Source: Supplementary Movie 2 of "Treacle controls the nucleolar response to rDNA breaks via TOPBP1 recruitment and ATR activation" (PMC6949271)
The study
The authors induce DNA double-strand breaks in the ribosomal DNA repeats of cultured human cells and study how DNA damage signalling proteins and the nucleoli respond. Breaks are made by transfecting mRNA for the endonuclease I-Ppo1, which cuts within the 28S part of each rDNA repeat and at a few other genomic sites.

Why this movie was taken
To follow NBS1, a subunit of the MRE11/RAD50/NBS1 complex, in a living cell after I-Ppo1 transfection. The cell is a human U2OS osteosarcoma cell; according to the text, the line lacks normal full-length NBS1 (NBS1ΔN) and stably expresses wild-type NBS1 tagged with mNeonGreen. Green is NBS1-mNeonGreen; grey is the phase-contrast image. Single panel, widefield, 63× oil objective, one image every 3 min; movies of single cells were aligned to compensate for cell movement. The printed clock (hh:mm) gives time after I-Ppo1 mRNA transfection, from 00:00 to 02:30. Scale bar 10 µm.

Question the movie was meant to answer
Does the distribution of NBS1 or the appearance of the nucleoli change after I-Ppo1 transfection, and if so, when and where?

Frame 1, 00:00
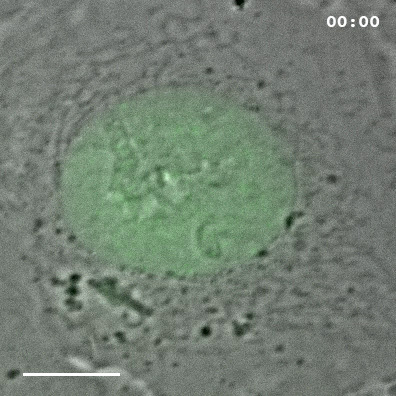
The nucleus of this U2OS cell holds its ribosomal DNA repeats inside nucleoli, where RNA polymerase I transcribes them and the new rRNA is assembled into ribosome subunits. NBS1 travels with MRE11 and RAD50 as a mobile complex that binds broken DNA ends and helps activate the kinase ATM; its phosphopeptide-binding domains also let it dock on phosphorylated partners, including MDC1 in chromatin and Treacle in nucleoli, as shown in other work. I-Ppo1 will cut mainly in the 28S sequence, so the experiment asks whether the cell's break sensor moves to damaged rDNA and whether the nucleolus reorganises. In other studies, rDNA breaks silence polymerase I and draw the rDNA to the nucleolar edge as caps.

At the moment of transfection the cell probably contains little or no nuclease, since the mRNA must first enter and be translated. NBS1-mNeonGreen fits that resting state: it fills the nucleus, is nearly absent from the cytoplasm, and forms no bright foci. Against the diffuse pool it also carries some 40–50 fine, weak puncta across the nucleus, each only about a fifth brighter than its surroundings. They might be spontaneous damage or telomere-PML bodies, which contain NBS1 in cells with alternative telomere lengthening such as U2OS [PMC8064153]; nothing here identifies them. Phase contrast shows irregular, textured material near the nuclear centre and a curved body lower down, probably extended, active nucleoli. NBS1 neither clearly concentrates in nor avoids them, although out-of-focus widefield signal could hide modest differences.

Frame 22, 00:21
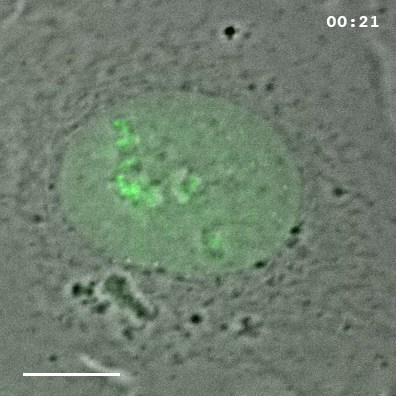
The cell's break sensor is now gathering inside nucleoli, probably because enough I-Ppo1 has been translated and imported to cut the rDNA. NBS1-mNeonGreen shows no nucleolar gathering through 00:15, forms clusters in the large nucleolus and a faint one in the lower nucleolus by 00:18, and three minutes later is brighter in both and also present in the central one. By 00:21 nucleoli hold roughly a tenth of the nuclear signal. This supports the earlier reading of the textured bodies as nucleoli. The onset is fast but not equal between them, perhaps because they differ in rDNA content or cutting.

NBS1 forms many small beads within these bodies rather than a few caps at their edges, and the nucleoli remain irregular and extended. Sensor recruitment therefore comes before any obvious reorganisation. The beads probably mark rDNA units, with NBS1 held by phosphorylated Treacle as well as by broken ends; this movie cannot separate the two. The nucleoplasm dims slightly, and its fine puncta, steady until 00:15, drop to about half as many by 00:21. Both are consistent with recruitment from the mobile pool, although bleaching or poorer detection of weak puncta could contribute.

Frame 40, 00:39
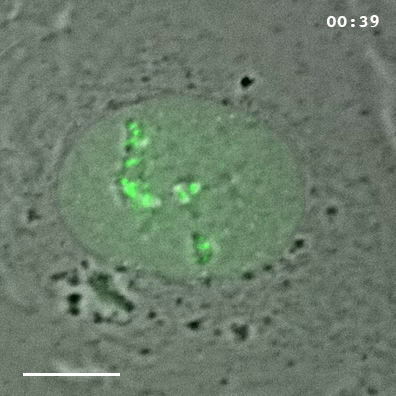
The nucleoli have begun to reorganise, with NBS1-bound rDNA probably drawing together as ATM signalling shuts down polymerase I. NBS1 first keeps loading without much change of position: its nucleolar total grows by about half from 00:21 to 00:30, in all three bodies, and then levels off at roughly a sixth of the nuclear signal. From 00:33 to 00:39 the beads tighten into clumps, although they remain about as numerous. The lower arm of the large nucleolus contracts into a more compact band, the central nucleolus resolves into two bright lumps, and the lower one becomes smaller and denser in phase contrast around a bright focus.

Recruitment therefore came first and visible compaction followed roughly 15 minutes later, fitting the idea that silenced rDNA no longer holds the nucleolus extended. Because the nucleolar total is already level, the coarser pattern reflects NBS1-bound material rearranging rather than much added NBS1, though a small focus shift could contribute. The clumps still lie within or along the nucleolar bodies, so they are not yet clear caps. The nucleoplasm forms no comparable foci and most of its fine puncta have faded from detection, so the visible NBS1 response remains concentrated in nucleoli.

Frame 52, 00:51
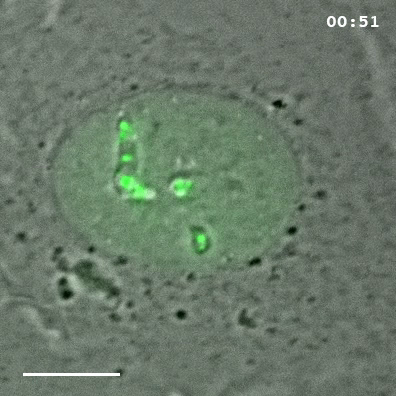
The damaged rDNA is probably still coalescing, and it is starting to separate from the rest of the nucleolar material. Across the nucleoli, resolvable NBS1 clusters fall from about fifteen to nine between 00:39 and 00:51 while the nucleolar total rises by only about 5%, which fits merging rather than fresh recruitment. In the large nucleolus, the upper beads merge into two touching ones, and the lower band rounds into two bright foci by 00:45 that nearly touch at 00:51. Dark nucleolar material with little NBS1 now lies between the foci of the upper arm. The two lumps of the central nucleolus join by 00:42 and then shorten into one mass, while the lower nucleolus becomes smoother and denser around one dominant focus, with a weaker one touching it about 0.9 µm away.

Such steady coarsening in all three bodies makes a focus shift an unlikely main cause. In other cells, polymerase I shutdown lets the fibrillar compartments holding rDNA fuse and segregate from the granular component; the rounding here fits that, although transcription is not measured. The foci still overlap the nucleoli, and widefield cannot tell whether they sit inside or on the surface, so caps remain unproven. The nucleoplasm still shows no clear NBS1 foci.

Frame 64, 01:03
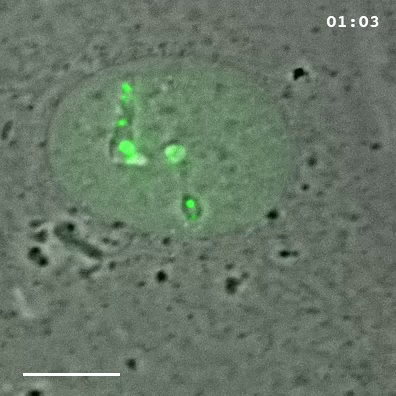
The damaged rDNA appears to be moving from the nucleolar interior toward its borders, as expected if silenced repeats are segregating into caps. The lower nucleolus shows this best: its dominant NBS1 focus, central at 00:51, lies toward one end by 01:00, while its weaker neighbour shifts to the opposite end. The two draw steadily apart, from about 0.9 to 1.4 µm by 01:03, with dark, NBS1-poor material opening between them. In the large nucleolus, the middle focus of the upper arm now sits at its side. These are the first cap-like arrangements, although widefield cannot prove a surface position.

The lower band's two foci become one elongated cluster, about 2.6 by 1.7 µm, in which two abutting peaks can still be made out; they may be coalescing or only overlapping in projection. The upper end still holds two adjoining beads. The central nucleolus rounds up gradually as its NBS1 lumps become more even. Its NBS1 dims by about a quarter until 01:00 and partly recovers by 01:03, so a passing focus change explains this better than NBS1 release. The nucleoplasm still lacks clear foci.

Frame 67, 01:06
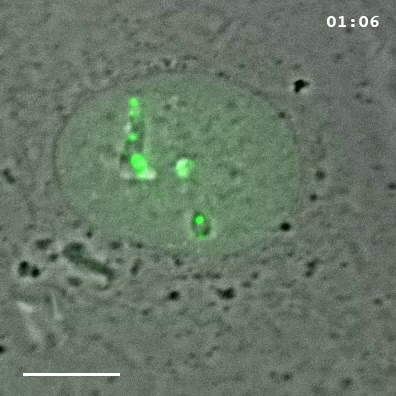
The NBS1-bound rDNA holds its segregated arrangement, so the border positions seen at 01:03 were not a one-frame fluctuation. The lower nucleolus supports this best: its dominant focus stays near one end, and the weaker focus now sits at the opposite tip, with dark NBS1-poor material still between them. Their gap grows again, from about 1.4 to 1.7 µm, continuing the separation under way since 00:51. That fits separate rDNA clusters settling at different parts of the nucleolar surface.

The large nucleolus keeps its two upper beads, side focus and dominant lower cluster at nearly the same spacing, so the whole nucleus has shifted without these clusters visibly merging. Coalescence is probably slow at this stage. The central nucleolus looks smaller, with NBS1 less evenly spread, but it remains phase-bright, so defocus could explain this. The nucleoplasm still forms no clear foci.

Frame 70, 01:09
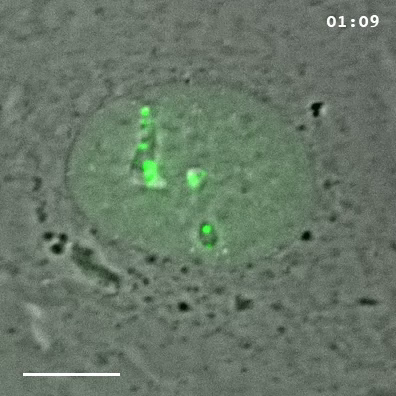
The rDNA clusters largely hold their segregated positions, so the arrangement seems to be persisting while slower local remodelling continues. The upper and side foci of the large nucleolus keep nearly the same spacing as the nucleus moves, and the lower nucleolus still carries NBS1 at both ends with dark, NBS1-poor material between. That the two end foci travel together fits attachment to one nucleolar body. Their gap widens only slightly more, from about 1.7 to 1.8 µm, so the separation is slowing, perhaps because both have reached the ends of the body.

In the large nucleolus, the second upper bead is slightly dimmer but stays about 1 µm from the tip bead, so these neighbours are not visibly fusing now. The dominant lower cluster remains elongated, with two peaks inside it. The central nucleolus shows NBS1 mainly on its lower side, with a weaker patch to one side, which may be early segregation, but defocus still limits that reading. The nucleoplasm remains without clear foci.

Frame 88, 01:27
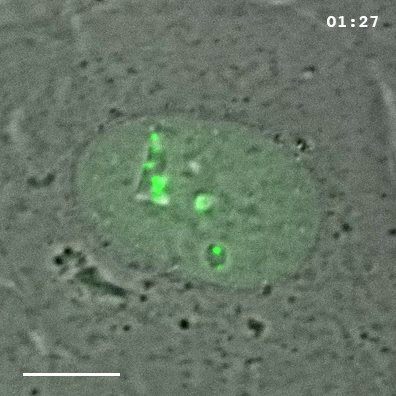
The nucleoli are continuing to shrink and round up, as expected if silenced rDNA and its nucleolar material relax into compact bodies. The large nucleolus changes most: the distance from tip bead to dominant lower cluster falls by about 15%, from roughly 6.0 to 5.2 µm, gradually to 01:18 and then in a further step between 01:24 and 01:27. The side focus also draws nearer the tip. The nucleus shortens slightly and turns, so tilt may contribute, but the lower nucleolus keeps its end-to-end focus spacing near 1.7 µm while its outline becomes rounder.

The second upper bead blurs into the tip around 01:15 to 01:18 and is resolvable again from about 01:21, so the two did not coalesce. The central nucleolus becomes a smooth, round body in phase contrast, but its NBS1 stays lopsided: a brighter core lies toward one side with a weaker extension beside it. This agrees with the pattern at 01:09, although blur prevents calling it a cap. Nucleoli hold a steady fifth or so of the nuclear NBS1 while the whole nucleus fades, which points to bleaching rather than release. No clear nucleoplasmic foci appear.

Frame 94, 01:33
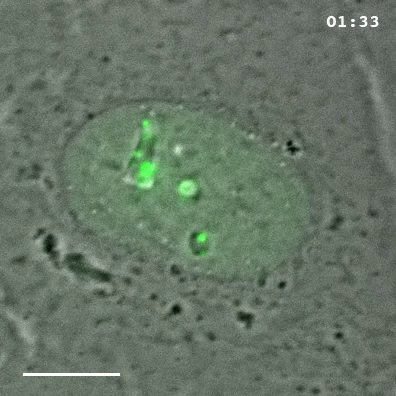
The large nucleolus's shortening has largely paused, so the segregated rDNA appears to be back in slow, local remodelling. Its tip bead and dominant lower cluster keep almost the same spacing, about 5.1 µm, from 01:27 to 01:33 while the nucleus shifts and turns slightly. The step before 01:27 may therefore have been one stage of relaxation, or partly tilt. The dominant cluster stays elongated at about 2.7 µm, and the side focus lies closer to it but weaker, which could reflect slow coalescence or a change of focus. The two upper beads keep their brightness and spacing, so they show neither NBS1 release nor merging.

The lower nucleolus still holds a strong and a weak focus near opposite ends, with NBS1-poor material between, which again favours stable cap-like clusters. The central nucleolus stays round, with NBS1 across it but brightest toward one side, and no resolved cap. The nucleoplasm still forms no clear NBS1 foci, so the visible response remains nucleolar more than an hour after recruitment began.

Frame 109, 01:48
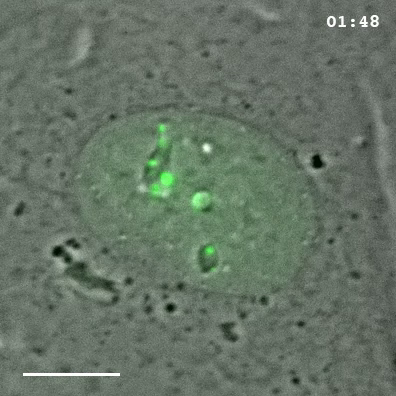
The damaged rDNA in the large nucleolus is resolving into separate NBS1 clusters rather than continuing to merge. From about 01:36 to 01:42 the elongated dominant cluster resolves into a round bright focus and a distinct, weaker focus about 1.4 to 1.5 µm away; both persist to 01:48. This weakens the earlier idea that the two foci of the lower band had fused, since they may simply have overlapped. Rounding into discrete bodies fits silenced rDNA condensing into individual caps, perhaps from different repeat arrays, though a turn could also uncouple overlapping clusters.

The second upper bead moves slightly farther from the tip, from about 1.2 to 1.4 µm, and the spacing from tip to dominant focus grows by up to a tenth. The lower nucleolus also lengthens slightly, carrying its strong and weak end foci from about 1.7 to 2.0 µm apart. As the nucleus itself becomes a little rounder, tilt or nuclear shape change probably contributes, so part of the earlier shortening may have been orientation too.

The central nucleolus stays round, with NBS1 still brightest toward one side and no clear cap, and the nucleoplasm still has no clear NBS1 foci.

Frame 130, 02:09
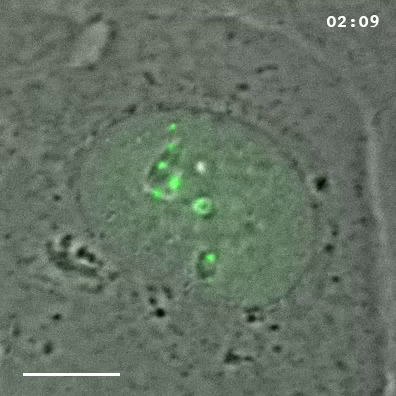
The rDNA clusters of the large nucleolus are settling at separate points on its border, which strengthens the cap reading. The weaker focus that split from the dominant one moves from about 1.6 to 2.2 µm away, and by 02:09 the two mark opposite lower corners of the body, with NBS1-poor material between them. The second upper bead sits at the body's upper end. The tip bead draws away from it, from about 1.4 to 2.0 µm, and now lies beyond the body, perhaps an rDNA array left outside as the nucleolar material retracts. The side focus still overlaps the body, where widefield cannot separate surface from interior.

The central nucleolus takes on a ring-like outline in phase contrast from about 01:54, but its NBS1 does not: the sensor stays concentrated in one blurred core toward one side of the body, with a weaker spread across the rest. This could be one broad rDNA cluster seen out of focus or from above, and no separate cap is resolved.

The lower nucleolus keeps its strong end focus, while the opposite one becomes fainter, through NBS1 loss, bleaching or focus. No clear nucleoplasmic foci appear, so the visible response remains nucleolar.

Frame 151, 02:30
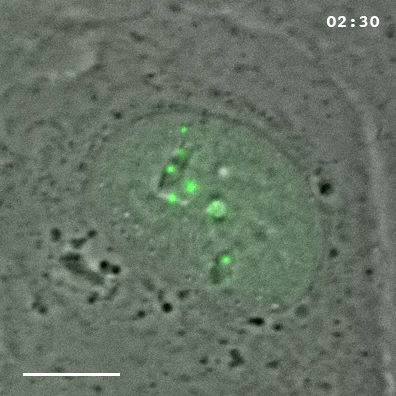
The segregated rDNA is moving clear of the remaining nucleolar material in the large nucleolus, strengthening the cap reading. Its dominant NBS1 focus shifts sideways off the dark body, widening its gap from the side focus from about 2.3 to 2.5 µm by 02:24 and 2.7 µm by 02:30. Its gap to the weaker corner focus barely changes, so this is not uniform stretching. The tip bead also ends farther from the second bead, at about 2.3 µm. Continued retraction of nucleolar material could leave these clusters beside it, although a late turn or tilt may contribute.

The central nucleolus keeps its NBS1 in one blurred core toward one side, with a weaker spread across the body and no resolved cap. The lower nucleolus keeps its strong focus at the border and only a faint opposite one.

NBS1 still forms no clear nucleoplasmic foci. Through 02:30 the visible response stays nucleolar: recruitment from about 00:18, compaction from 00:33, and cap-like segregation from about 01:00. The nucleolar signal has fallen to about half its 00:51 level, but the whole nucleus has faded by some 40%, so bleaching probably explains most of it; a modest release or focus loss cannot be excluded. Nothing here shows repair finishing or nucleoli recovering.

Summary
NBS1 works with MRE11 and RAD50 as a mobile break sensor that binds DNA ends, helps activate ATM and docks on phosphorylated partners; in nucleoli, other work identifies Treacle as one, reported to bring NBS1 there after damage [PMC7351224]. At 00:00 NBS1 fills the nucleus, with only fine, weak puncta. From about 00:18 it gathers as beads within irregular nucleoli, probably once translated I-Ppo1 has cut the rDNA, and by 00:30 loading levels off at about a sixth of the nuclear signal. From 00:33 the beads tighten, and by 00:51 they have merged into fewer, brighter clumps while the nucleoli contract. Since nucleolar NBS1 rises little meanwhile, this is mainly rearrangement. In other studies, ATM-dependent silencing of polymerase I lets rDNA coalesce and segregate; neither transcription nor ATM activity is measured here. From about 01:00, NBS1 foci lie toward nucleolar borders beside dark, NBS1-poor material. Some clusters later separate rather than merge, and by 02:30 the large nucleolus carries discrete foci along and beside a smaller body. The central nucleolus instead rounds up with one blurred, off-centre NBS1 core. Neither repair completion nor nucleolar recovery is visible.

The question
Yes, both change. NBS1 shifts from a mainly diffuse nuclear distribution (00:00) to nucleolar clusters by 00:18, clearly by 00:21. Nucleolar reorganisation follows: compaction from 00:33–00:39, rounding and coarse foci by 00:51, and cap-like border foci from about 01:00, seen at 01:09 and 01:33 and most clearly separated at 02:30. The paper's companion movie of Treacle in another cell shows a similar course: fine foci merge around 00:57–01:18 and lie at the edge of a rounded nucleolus by about 01:27–01:39, which supports the cap reading. Other work places Treacle in fibrillar centres at 30–60 min of rDNA stress and in caps by 3 h [PMC13183679]. The movie answers clearly for NBS1 recruitment and its order relative to visible nucleolar change in this cell. It answers only partly for caps, because widefield cannot establish a surface position and the central nucleolus shows none. One cell without an uncut control cannot show that cutting caused the changes.

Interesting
1. NBS1 forms no bright nucleoplasmic foci, although I-Ppo1 also cuts elsewhere, and the fine puncta present at the start fade from detection as nucleoli fill, mostly between 00:18 and 00:39. Nucleolar sites may draw NBS1 away from other places, or bleaching, focus and movie compression may hide weak spots. I am fairly sure of the fading in this recording, not its cause. Confocal imaging with γH2AX, PML and labelled non-rDNA sites, with and without Treacle, would test this.

2. One NBS1 bead ends beyond the upper end of the large nucleolus, its gap to the next bead growing from about 1.2 µm at 01:33 to 2.3 µm at 02:30. It may be an rDNA array left behind, perhaps tethered by its chromosome, as nucleolar material retracts. The position is clear in projection; the explanation is a guess. Three-dimensional imaging with UBF and rDNA or chromosome-arm labels would help.

3. The nucleoli respond differently: the central one keeps NBS1 spread over a round body with a core toward one side, rather than separate border foci. It may hold a single cluster seen from above, segregate differently, or simply lie out of focus, which I consider likeliest. Z-stacks with UBF and a granular-component marker in many cells would distinguish these.

